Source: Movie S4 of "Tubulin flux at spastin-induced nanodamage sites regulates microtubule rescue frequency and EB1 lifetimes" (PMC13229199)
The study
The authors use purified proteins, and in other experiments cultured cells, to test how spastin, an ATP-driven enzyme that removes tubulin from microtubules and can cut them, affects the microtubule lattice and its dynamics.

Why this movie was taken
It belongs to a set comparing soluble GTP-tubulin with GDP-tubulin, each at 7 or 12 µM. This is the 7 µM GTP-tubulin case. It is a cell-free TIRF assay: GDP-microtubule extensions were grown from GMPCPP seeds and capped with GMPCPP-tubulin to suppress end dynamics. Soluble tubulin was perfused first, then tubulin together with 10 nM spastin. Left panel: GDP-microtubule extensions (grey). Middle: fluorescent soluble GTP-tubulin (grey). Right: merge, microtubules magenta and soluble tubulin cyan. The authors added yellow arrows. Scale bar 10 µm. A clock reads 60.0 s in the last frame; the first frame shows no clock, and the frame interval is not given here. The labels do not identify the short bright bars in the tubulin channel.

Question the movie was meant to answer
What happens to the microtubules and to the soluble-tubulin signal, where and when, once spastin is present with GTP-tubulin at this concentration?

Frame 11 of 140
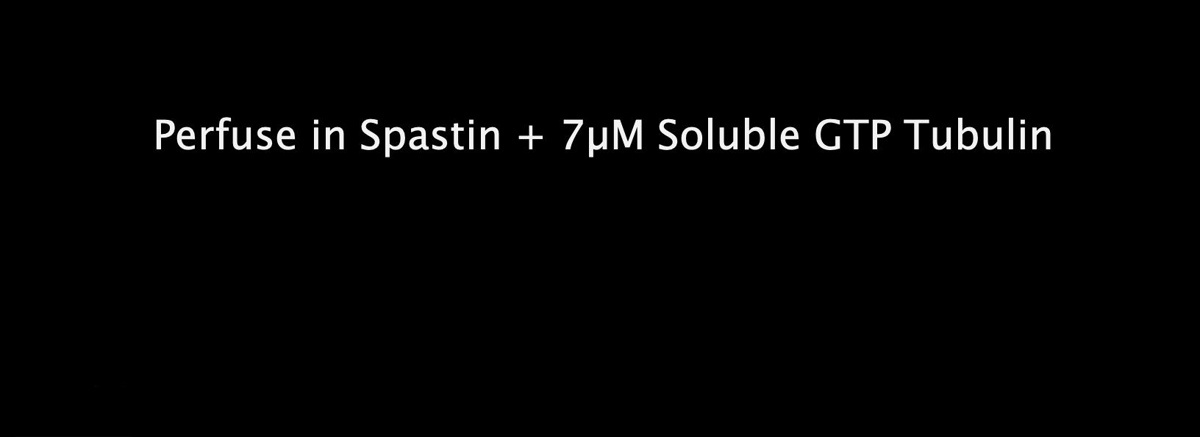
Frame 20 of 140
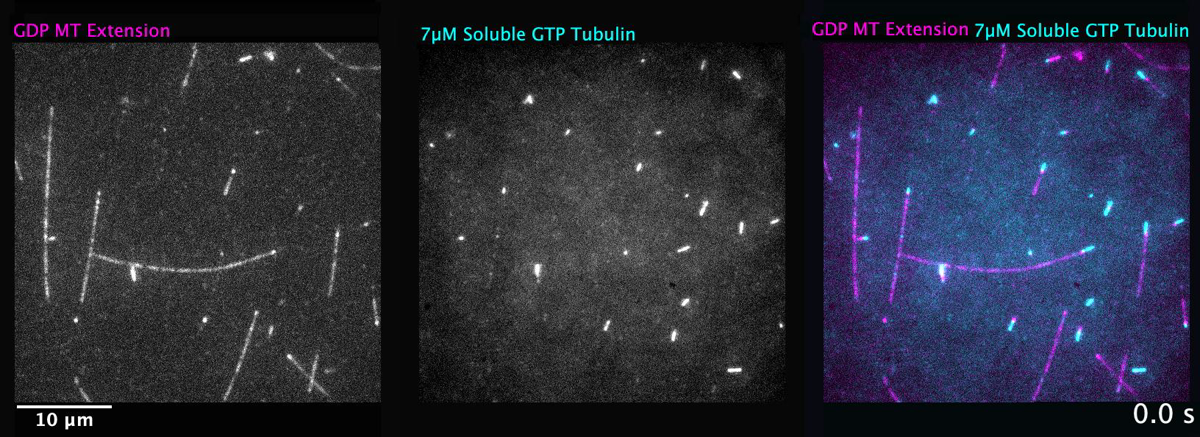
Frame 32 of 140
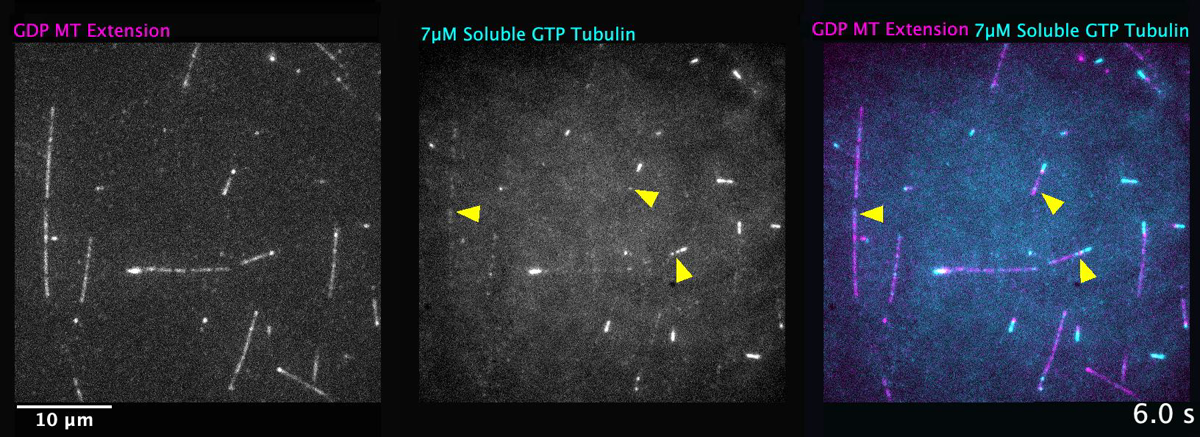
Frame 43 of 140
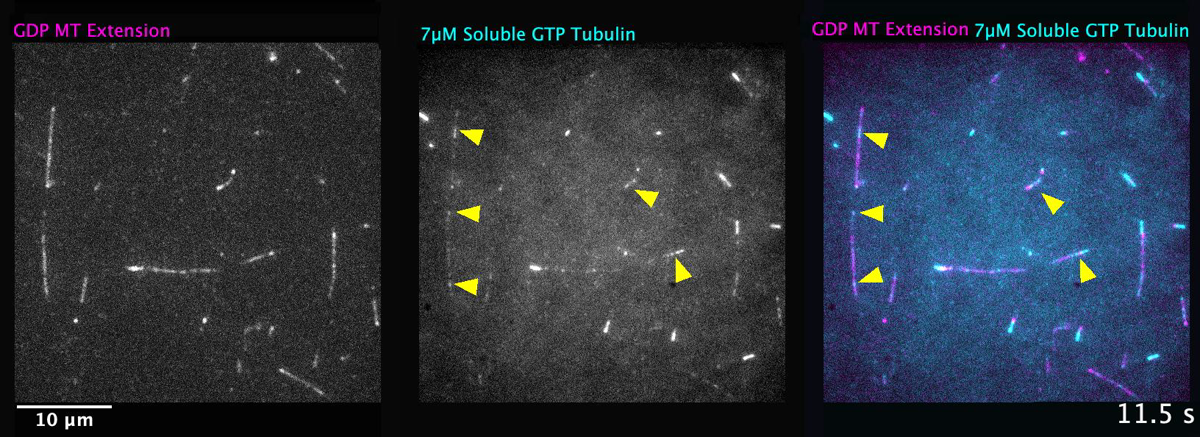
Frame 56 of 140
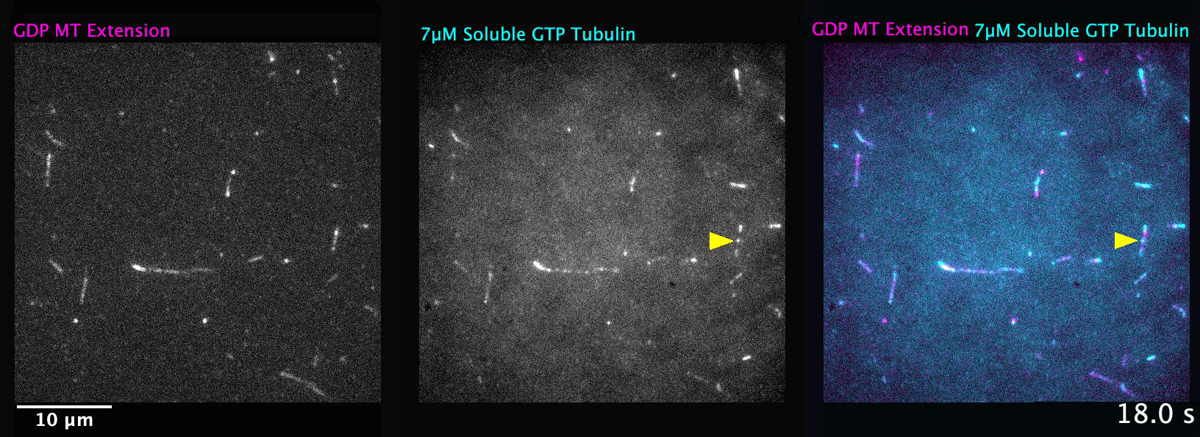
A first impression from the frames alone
Soluble tubulin marks the break site before the old lattice visibly thins. Seen: a soluble-tubulin spot is arrowed on the tall extension by 4 s, while the old-lattice label there still looks continuous. The site goes dim from about 5.5 s and has parted by 8.5-9 s. Inference: tubulin may enter gaps too small to see as label loss, so incorporation would be the earliest sign of spastin attack. Alternatively, spastin clusters may recruit free tubulin to the site, or the patch may create a weak lattice boundary. The arrows were chosen by the authors, so one site cannot show that the order is general.

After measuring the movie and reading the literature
Fresh tubulin marked one cut, not a rule
At one cut, fresh tubulin appeared about three seconds before the microtubule parted and before its old material visibly thinned, but across 19 cuts this order was not the rule.

Two facts limit this finding. The tests that would show cause, labelled spastin and evenly labelled lattice, cannot be run on these movies. And the test of generality came out against it.

Spastin pulls tubulin out of microtubules, and free tubulin can refill the holes. The first reader saw fresh tubulin marking a cut before the old lattice thinned. At that one site the effect is real but misplaced. The microtubule parts abruptly at 5.5 s, about 0.9 µm from the arrowed spot. At the true break a smaller spot climbs from about zero to 51 units over 3 s while old label shows no lasting loss; both collapse in one frame. The cameras recorded simultaneously, so this is not a channel delay. The site was already poorly labelled before spastin, so partial loss could have been missed.

I then scored 19 internal cuts in the two GTP-tubulin movies. A sustained tubulin rise came before 11, against 9 expected at intact positions; old-label loss came before 8, against 1.7 expected. Where both were timed, tubulin led three times and lagged twice. Averaged over cuts, old label declines for seconds before parting while tubulin stays within its control band. Because cuts were defined by old label, this comparison leans its way, so I do not claim old-label loss comes first.

Some weak evidence favours the reader. Future cuts carry slightly more gained tubulin than intact positions (rank 0.62, p=0.03), and 15 cuts with 12 µM GDP-tubulin do not (0.38). But only 6 of 19 cuts stand out, the effect fades without the seed site (p=0.07), and the other six cuts in this movie show none (0.45). An earlier figure of 0.65 included signal present before spastin.

Cuts happen with little fresh tubulin in the GDP movies and at several sites here, so a patch is not needed for a cut. Whether a patch can weaken a site, or whether spastin holds free tubulin there, is untested.

The ordinary reading is best: unresolved damage is refilled along the filament, and some places lose the contest and break. The source paper already says nanodamage can become a visible cut and that severing passes through repair intermediates. Its figures for this assay plot mean incorporation per microtubule. One clear example illustrates that claim; the extension, that incorporation is the earliest sign, is not supported by these 19 cuts.

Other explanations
These are not mutually exclusive.

1. Chance coincidence of a patch and a cut at this one site: about 35%. For: S4 without this site has rank 0.45. Against: only 13% of control positions on this filament were positive by then.

2. Pre-existing weak or gapped lattice at the seed site: about 20%. For: site dim before spastin, dimness rank 0.96. Against as a rule: 19 cuts do not favour dim sites (0.44, p=0.82). The authors say HiLyte647 label is uneven and cannot detect nanodamage (written for another assay in the paper).

3. The new patch creates a weak boundary that causes the cut: about 10%. For: the gap opened 0.9 µm from the brighter patch. Against: cuts occur with little incorporation in S1 and S3 and at several S4 sites. Early tubulin did not consistently predict survival. Cause was not tested.

4. Spastin clusters hold free tubulin without incorporation: about 10%. Not testable here because spastin is unlabelled. Against: weak GDP-tubulin signal with the same enzyme, unless recruitment depends on nucleotide.

5. Artefact (drift, bleed-through, arrow overlay, channel delay): under 5%. Panels align within 1 px, tubulin rises while old label does not, background was read away from the arrow, and cameras were simultaneous.

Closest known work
Nearest opened: PMC13229199 (source). Same assay and same general claim that repair accompanies extraction before severing. What is left: only the cut-by-cut timing, which came out mixed.

PMC9294387 (review, passages opened): extraction versus refilling ends in a healed island or a completed cut rich in GTP-tubulin, citing Vemu et al. 2018 Science. That primary paper is probably the closest prior work, but I could not find it in the open set and did not open it; it may contain per-site timing.

PMC7611741 (passages opened): motors remove dimers and free tubulin refills; gain and loss of the two labels were not always correlated because of low labelling. Different damage source.

PMC7280784 (passages opened): laser damage lowers tubulin signal, then repair or breakage; no spastin.

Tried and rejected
Tubulin as general first sign: not supported (11/19 versus 9.0 expected; without the poorly baselined S2 B and D, 10/14 versus 7.4, p=0.06; also without seed 9/13 versus 7.2, p=0.18). Dim old label as general predictor of cuts: not supported. Early tubulin predicting survival: no consistent sign; nominal positives only in S4 D and F.

Method limits: the first onset detector missed the seed site and was dropped; the second finds it. S2 B and D have unstable pre-spastin baselines. Cuts were defined in the old-label channel, which favours seeing old-label loss. Cuts on one filament are not independent. In S1 A, arrow overlays raise some control positions, which lowers that filament's ranks. No blinded or independent annotation of cuts.

Cannot be run here: labelled spastin, evenly labelled lattice.

